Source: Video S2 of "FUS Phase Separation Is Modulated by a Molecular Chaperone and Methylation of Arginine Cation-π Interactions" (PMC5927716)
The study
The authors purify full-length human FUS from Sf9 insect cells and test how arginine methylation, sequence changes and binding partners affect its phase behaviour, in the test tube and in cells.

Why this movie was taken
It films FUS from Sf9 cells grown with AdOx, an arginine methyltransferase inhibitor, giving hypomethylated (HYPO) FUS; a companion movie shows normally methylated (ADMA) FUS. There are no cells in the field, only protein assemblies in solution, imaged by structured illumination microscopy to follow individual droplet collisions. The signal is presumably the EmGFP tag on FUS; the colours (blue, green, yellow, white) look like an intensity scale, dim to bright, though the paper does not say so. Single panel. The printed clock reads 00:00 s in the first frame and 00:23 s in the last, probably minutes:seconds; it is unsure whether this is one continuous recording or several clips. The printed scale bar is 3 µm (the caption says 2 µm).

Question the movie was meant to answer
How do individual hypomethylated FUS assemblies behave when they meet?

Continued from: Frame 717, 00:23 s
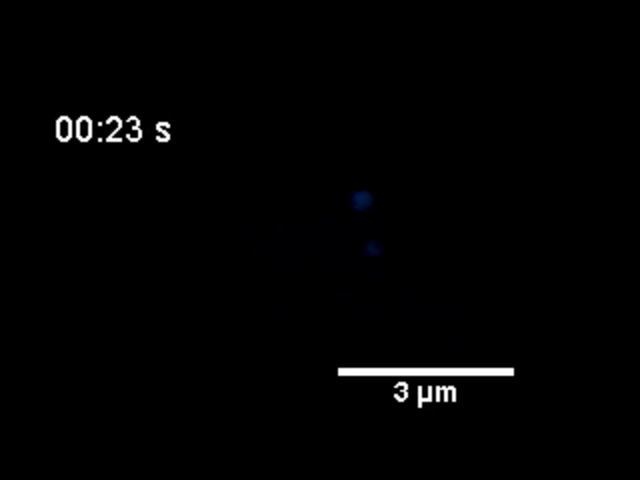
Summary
Purified FUS condenses through weak, reversible contacts. In other work, tyrosines of its prion-like domain bind arginines in its RGG regions, and arginine methylation weakens this binding [PMC6018615]. Hypomethylated FUS should therefore bind itself more strongly and rearrange more slowly.

The movie mainly follows one pair of near-equal FUS droplets, probably already joined at 0 s. Side-on views from the first second onward show two rounded lobes with centres about 0.85–0.9 µm apart. The pair wanders and tumbles mainly by thermal motion: its mean squared displacement grows in proportion to time, and its rotation rate suits a pair this size in water. At about 2, 5, 11 and 20 s it looks compact and bright, almost fused, but each time two lobes return, so overlap along the viewing axis explains the change. At 22 s the spacing is still about 0.88 µm and the neck is no wider. Small particles and one 0.6 µm droplet come up against the pair and leave. By 23 s the pair fades, most likely leaving focus. About 20 s thus bring no measurable coalescence, which fits a very viscous or gelled material.

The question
The movie answers partly. Once joined, these hypomethylated FUS droplets stay attached and neither fuse nor round up. The side-on views at 12 and 16 s show this best, alongside those at 2 and 22 s. The 2, 5 or 20 s frames alone could suggest fusion, but two lobes reappear afterwards. The faint spots at 23 s keep the spacing, although no bridge is visible.

Meetings are shown less well. The pair's first contact was not filmed. A 0.3 µm particle at 4 s and a 0.6 µm droplet at about 22 s reach a droplet's outline and leave without sticking or merging; approaches to the edge signal near 9–17 s also left no lasting adhesion. In the companion ADMA movie, by contrast, two droplets of about 1 and 1.3 µm touch and become one nearly round body in about 6 s. The difference fits slower rearrangement of hypomethylated FUS, but each movie follows essentially one pair.

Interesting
1. Each lobe looks nearly spherical although the pair never rounds up. FUS may have been fluid when each droplet formed, then hardened before or after they met. Confidence is low to moderate, because blur also rounds outlines and a viscous liquid fits. Photobleaching recovery and induced fusion at different droplet ages would test it.

2. Brief encounters left no new bonds, although the pair's own bond lasts. Adhesion may need prolonged contact, or the surfaces may be poorly sticky. Confidence is low: the passers-by may lie at slightly different depths, and the edge signal may include spill-over. Optical tweezers could press droplets together for set times and measure the separation force.

3. The junction survives tumbling, but this does not show rigidity. Two featureless spheres could roll over each other at constant spacing and look the same. A rigid bridge and a mobile adhesive contact therefore remain possible. I am confident only of the attachment. Bleached marks on each droplet would reveal rolling, and two-colour droplets would show FUS exchange across the contact.

